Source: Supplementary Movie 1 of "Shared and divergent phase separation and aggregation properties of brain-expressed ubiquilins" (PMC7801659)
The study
Ubiquilins (UBQLN1, 2 and 4) are closely related proteins involved in protein quality control and linked to neurodegenerative disease. The authors compare how the three assemble and aggregate, using purified protein fragments, transfected human cells and human brain tissue. In live cells they express each ubiquilin fused to eGFP and study its bright spots (puncta).

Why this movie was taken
It accompanies the photobleaching experiments as an example of how puncta behave over time. It shows wild-type human UBQLN1 fused to eGFP, overexpressed by transient transfection, apparently in HEK-293T cells. The single greyscale panel is taken to be the eGFP signal, so brighter means more eGFP-UBQLN1. The field is a very small crop (34 by 34 pixels, 68 frames). Live imaging in the paper was on a confocal microscope (40x water lens) 24 h after transfection. The supplement gives a 2.5 µm scale bar; it is not clear in the frames. The frame interval is not stated for this movie, and no bleaching is mentioned for it.

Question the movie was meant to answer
How do eGFP-UBQLN1 puncta in a living cell behave over time, in position, shape, size and number, and in relation to one another?

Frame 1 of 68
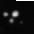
UBQLN1 is a shuttle protein: its N-terminal UBL domain docks on the proteasome, its C-terminal UBA domain binds ubiquitin, and its central STI1 repeats hold hydrophobic clients. Weak contacts among many molecules can gather them into puncta. Most of the mechanism comes from the relative UBQLN2, whose second STI1 region is essential for condensates (PMC13083928); ubiquitin tunes them, since single ubiquitin dissolves UBQLN2 droplets while low amounts of K63-linked chains promote them (PMC13202630). In cells, UBQLN2 puncta are a mixture of liquid-like condensates, gels and aggregates that appearance alone cannot separate (PMC10933299). Puncta attached to vesicles are also possible. Behaviour over time is more telling: liquid droplets that touch should fuse and round up, whereas solid particles should stick together while keeping their outlines.

At the start, this transfected cell has concentrated eGFP-UBQLN1 into four separate puncta: one large and bright, two smaller ones nearby, and one faint. If the scale bar at the field's edge is complete, the large one is about 0.7 µm across and the two smaller ones under 0.5 µm, close to what a confocal microscope can resolve, so fine details of outline mean little. The faint one may contain less protein or lie partly out of focus. The surroundings look almost dark, so UBQLN1 is strongly enriched in the puncta, although the display contrast may hide a dilute cytosolic pool. The large punctum and its lower neighbour lie close enough that small movements could bring them into contact.

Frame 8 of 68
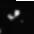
The two smaller UBQLN1 puncta have come together and are probably beginning to coalesce, although one of them first drew close to the large punctum. Over frames 2 to 4 that lower punctum moves right beside the large one, with signal between them rising to roughly half its own brightness, yet they do not visibly fuse. The other small punctum then reaches it from the far side, and by frame 5 the two make a two-lobed body that loses most of its notch by frames 6 and 7, while the gap to the large punctum shows again at frame 6. Closeness within the resolution limit is therefore not enough for fusion, perhaps because the surfaces lay at different depths or had not truly touched. By frame 8 the joined pair is somewhat shorter and brightest toward one end. Liquid droplets would do this as surface tension closes the neck and their contents mix, but adhesion of soft solids, or overlap in depth, remains possible.

The large punctum stays distinct and lengthens slightly, and from frame 7 a dim bridge links it to the pair, which could be first contact or just overlapping blur. The faint punctum stays separate, while another enters from the edge of the field. This wandering fits thermal jostling plus cytoplasmic flow, though transport on vesicles is not excluded.

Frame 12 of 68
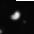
The large UBQLN1 punctum is now merging with the pair formed earlier, so three of the original puncta are becoming one body. The dim bridge at frame 8 was probably real first contact: it thickens by frame 9, is nearly as bright as the smaller lobe by frame 10, and by frames 11 and 12 the curved body has shortened into a bean with a shallow notch on one side. The total eGFP signal of this assembly stays within about 3% of the combined signal of the three separate puncta at frame 1, so the merger redistributes existing UBQLN1 with no detectable recruitment or loss.

Neck filling followed by shortening is what surface tension does to liquid-like condensates, as molecules that keep breaking and remaking weak contacts flow into the junction. Rigid particles merely sticking together should have kept their outlines, so that reading weakens, though movement in depth could still hide a gap. The end from the large punctum remains brightest, so mixing or shape relaxation may be incomplete; one label cannot distinguish these.

The faint punctum moves in broadly the same direction as the merging body and stays more than 1 µm from its centre, so it has not yet had the chance to fuse.

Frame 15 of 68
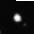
The three merged UBQLN1 puncta are relaxing into one compact droplet, the next step expected of a liquid-like condensate. The notch shallows at frame 13 and is gone by frame 14, leaving an oval, and by frame 15 the body is nearly round, with corners that may only reflect coarse pixels. Surface tension probably drives this by pulling in the protruding lobe to reduce exposed surface.

The bright end no longer stands out, which fits mixing, although near-saturated signal could hide a remaining difference. The droplet's peak brightens as its outline shrinks while its total signal hardly changes, so the same protein is being packed into a smaller outline, probably because rounding makes the droplet deeper along the optical axis; recruitment of new protein or movement into focus should have raised the total. An elongated body tipping end-on would look similar, so staying round in later frames would be the stronger evidence.

The droplet and the still-separate faint punctum shift in roughly the same direction, suggesting shared cytoplasmic flow or cell drift. The edge punctum nearly disappears, probably by leaving the field or focal plane.

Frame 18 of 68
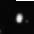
The merged UBQLN1 body stays in one piece but does not hold its round shape. It remains compact through frames 16 and 17, then by frame 18 is a longer, narrower oval with slightly lower peak brightness. A relaxed droplet should stay round unless something deforms it, so the rounding at frame 15 is weaker evidence for completed liquid relaxation than it seemed. A body still oblong in three dimensions could have tipped toward the optical axis and now be turning back, which would explain both the lengthening and the dimming. Alternatively, cytoplasmic flow or cytoskeletal crowding may be stretching a soft condensate, or movement during the scan may be smearing it. No notch returns, so the merger is not visibly reversing.

The faint punctum swings around the larger body and comes somewhat closer, while a gap remains. Their paths differ, so shared drift cannot explain all the motion; local thermal jostling or flow probably contributes. The edge punctum persists weakly, so it had not left entirely.

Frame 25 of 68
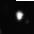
The merged UBQLN1 body stays in one piece but keeps changing shape instead of settling into a sphere. It shortens into a brighter oval by frames 20 and 21, stretches into a slanted, uneven body at frame 23, when it is only about 0.6 times as wide as it is long, tapers like a pear at frame 24, then shortens into a wedge with one shoulder at frame 25. Since its necks filled within a few frames earlier, a simple free droplet should have rounded by now. Probably either a soft, viscoelastic condensate is being deformed by its surroundings, or an unevenly shaped, incompletely fused body is tumbling; the second would weaken the case for full liquid coalescence. The ragged side at frame 23 may be motion during the scan. Its total signal hardly changes, so the brighter peak at frame 25 reflects compaction rather than added protein.

The faint punctum comes near around frames 19 to 22 but never joins, and the gap widens as the large body moves away. Its signal flickers, dropping sharply at frame 22, recovering at frame 23 and weaker again at frames 24 and 25. Such quick reversals fit a small body moving in and out of the focal plane better than bleaching or protein loss.

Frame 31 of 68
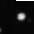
The merged UBQLN1 body loses its wedge shape by frame 26 and then stays compact through frame 31, its longest nearly round spell so far. Small corners and a brief side nub still come and go, so it is not a perfect sphere. Slow relaxation of a soft, viscoelastic condensate would fit: surface tension draws in the shoulder while the surroundings keep nudging the surface. An elongated body tipping end-on should brighten, yet this one dims from about frame 28, so simple tipping now explains the rounding less well. Movement out of focus could still both dim the body and blur away its irregularities. Slight flattening or protein loss is also possible.

The faint punctum shifts in the same direction as the large body, keeps its gap and fades further, consistent with shared drift and defocus. Meanwhile the edge punctum brightens, probably as it moves into view, so uniform bleaching alone cannot explain these changes.

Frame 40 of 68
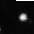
The merged UBQLN1 body holds together as a compact, nearly round punctum, so its three-way merger looks stable, with no notch returning and no fragment splitting off. It becomes slightly oblong and slanted at frames 34 and 35, and oblong again at frame 36, then compact by frame 37, a much smaller excursion than the stretching around frame 23. This fits a soft condensate whose surface tension keeps limiting deformation, although a slightly irregular, stiffer body that rotates could look the same.

Its peak brightness recovers from frame 34, but its total signal does not, ending about 10% below frame 28. The recovery therefore reflects denser packing in the focal plane rather than returning protein, and a shift in focus, mild bleaching or slow protein loss all remain open. From frame 37 the brightest region sits off-centre, perhaps because the body is thicker there or its protein is not evenly packed, so complete mixing remains unproven.

The large body and faint punctum both shift in a similar direction by frame 40, again suggesting shared drift. Their blurred edges nearly meet at frames 39 and 40 without a clear merger. The edge punctum dims to about frame 39, probably by moving partly out of view, and starts to brighten again at frame 40.

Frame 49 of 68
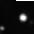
The merged UBQLN1 body stays whole and keeps returning to a round shape after small distortions. It is oblong and slanted at frame 43, upright and oval at frames 45 and 46, and nearly circular by frame 49. A soft condensate nudged by the cytoplasm and rounded again by surface tension would do this. The turn of its long axis between frames 43 and 45 also fits a slightly oblong body rotating. The off-centre bright region is gone by frame 49, as mixing would predict, but the centre is now near saturation, and frame 47 was dimmer and patchier, so refocusing or reorientation could also explain it.

The edge punctum moves steadily into the field and is mostly in view by frame 49, which supports the idea that its earlier dimming was partial exit rather than dissolution. The large body wobbles but ends near where it began, so shared drift cannot explain this approach. The faint punctum remains dim and separate, and no new fusion occurs.

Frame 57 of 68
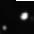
The merged UBQLN1 body deforms again but neither splits nor fully rounds. It is round at frames 49 and 50, stretches along a slant at frame 52, gains a narrower, dimmer shoulder at frame 53, and is a smooth oval again by frame 56. Two offset bands at frame 54 could suggest lobes separating, but their straight, abrupt boundary and disappearance by frame 56 point to movement during the scan. At frame 57 the body is compact yet still angular. The slant persists from frame 52, so a soft condensate pushed by its surroundings, or an oblong body turning into view, fits better than a free droplet at rest.

The edge punctum comes fully into view as a small, round, separate body, confirming that it had been partly cut off. It and the large body shift in broadly the same direction, keeping nearly the same gap, so they probably share some drift. The faint punctum takes its own path, sliding along the opposite border of the field and narrowing its gap to the large body, with centres just over 1 µm apart by frame 57, but it is still unfused. It brightens at frame 56, so it has not been lost to bleaching or dispersal.

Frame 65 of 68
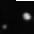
The merged UBQLN1 body is still one compact punctum, but its shape and orientation keep changing. Its long axis leans one way at frame 57, it passes through a blunt, broad-based form around frames 60 and 61, and by frame 65 it leans the opposite way with a slight dent on one side. Rotation of a slightly oblong body would explain this swing, and so would a soft condensate being pushed by its surroundings. The dent and uneven brightness are too small and brief to indicate splitting, but they leave full liquid relaxation unproven.

The large body dims clearly from frame 62, with softer edges at frame 64, and the edge punctum loses about a third of its signal over the interval. Shared movement out of focus is the simplest reading, although bleaching could contribute; protein loss from both is less likely.

The large body moves away from the edge punctum, modestly widening their gap, so the shared drift noted at frame 57 no longer dominates. The faint punctum, beside the large body at frame 57, is gone from its place at frame 58. It sat at the border of the field and the large body was moving that way, so it most likely slipped out of view; a dim glow on that border at frames 63 to 65 fits this. It holds only about 2% of the large body's signal, so a sudden merger would leave no trace in brightness and cannot be strictly excluded.

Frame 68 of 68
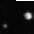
The merged UBQLN1 body ends the movie whole and compact, having lost the dent seen at frame 65. It is blunt at frame 66, tapers toward the edge punctum at frame 67 and is nearly round again at frame 68. A soft condensate being pushed and rounding up would do this, but so would a slightly irregular body turning. Its peak brightness partly recovers, but its total signal rises only a few percent and the edge punctum does not recover, so the earlier dimming may combine movement through focus with some bleaching. The brightest region lies off-centre again, so its absence at frame 49 was not good evidence of complete mixing.

The large body and edge punctum shift in a similar direction and nearly keep their gap, consistent with shared drift. A trace of haze at the field border beyond the large body is probably the faint punctum, just out of view.

Overall, contact, neck filling, conserved total signal and lasting union favour soft, liquid-like UBQLN1 puncta. The persistent irregularity probably reflects viscoelasticity, outside forces or incomplete relaxation; molecular exchange would need photobleaching to test.

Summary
UBQLN1 is a quality-control shuttle that links ubiquitinated clients to the proteasome. Work on its relative UBQLN2 shows that many weak contacts, with the second STI1 region essential, build condensates (PMC13083928), and that ubiquitin can dissolve or promote them depending on its form (PMC13202630). At frame 1 this cell holds eGFP-UBQLN1 in four separate puncta. One small punctum first draws close to the large one without visibly fusing, then the two smaller ones join by frame 5 and lose most of their notch by frame 8. The large punctum then bridges to the pair, and by frame 12 all three form a bean that becomes compact by frame 15. Total signal stays within about 3% throughout, so existing protein is redistributed. Neck filling followed by shortening is what surface tension would do to soft, liquid-like material.

The merged body never visibly splits through frame 68, but it does not settle into a sphere. It stretches around frame 23, is nearly round at frames 31 and 49, and deforms again from frame 52. A viscoelastic condensate pushed by the cytoplasm or a slightly oblong body turning could explain this. The faint punctum stays dim and separate until frame 57, then most likely slips out at the field's border; an edge punctum moves into view and stays separate.

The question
The movie answers this partly. Position, number and relations are fairly clear: puncta wander, partly together, and three become one through two successive mergers (frames 5 to 12) that last to frame 68. Proximity alone does not cause fusion: one small punctum sits beside the large one at frames 2 to 4 and parts from it by frame 6 before their later merger, and the faint punctum stays apart around frames 19 to 22 and 39 to 42. Shape and size are less certain. If the scale bar is complete, the bodies are only about 0.4 to 1 µm across, so fine outline details are near the resolution limit. The merged body compacts by frame 15 but later alternates between round and oblong (frames 23, 31, 49, 52 and 65). Its total signal falls about 10% by frame 40, recovers by frame 54 and ends about 20% lower, which fits focus shifts with possible bleaching. A single plane and an unknown frame interval leave viscosity, true volume and complete mixing unresolved. Overall, liquid-like coalescence is favoured but not proven. Lasting union is not decisive by itself: in the paper's UBQLN4 movie, a lobed body holds together for about 50 frames and then divides in two.

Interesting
First, merging appears to conserve material. The body's total signal after fusion matches the three separate puncta within about 3%, and it is about 1.2 to 1.3 times as wide as the original large punctum, close to the 1.2 expected from pooling their protein in a sphere. Confidence is moderate for signal and low for volume, given some saturation and an unknown display scale; calibrated z-stacks before and after fusion would test it.

Second, the merged body stays irregular, and its bright region goes off-centre again at frame 68. The paper's other UBQLN1 movie shows the same swings between round and oval after fusion, so this is not peculiar to one body. Other condensates often behave as viscoelastic fluids (PMC8514506); incomplete mixing, unevenly held clients or rotation are alternatives. The irregularity is moderately certain, its cause uncertain. Photoconverting one punctum before fusion would test mixing, and 3D imaging would separate rotation from deformation.

Third, the large body and edge punctum sometimes shift together late in the movie, but only along one direction, and their overall paths differ. Some shared cell drift plus independent jostling is the simplest explanation, though shared flow or attachment to cytoskeleton or organelles is possible. The co-movement is moderately certain, the mechanism is not. Imaging fiducial markers, microtubules and organelles, with brief nocodazole treatment, could distinguish these.

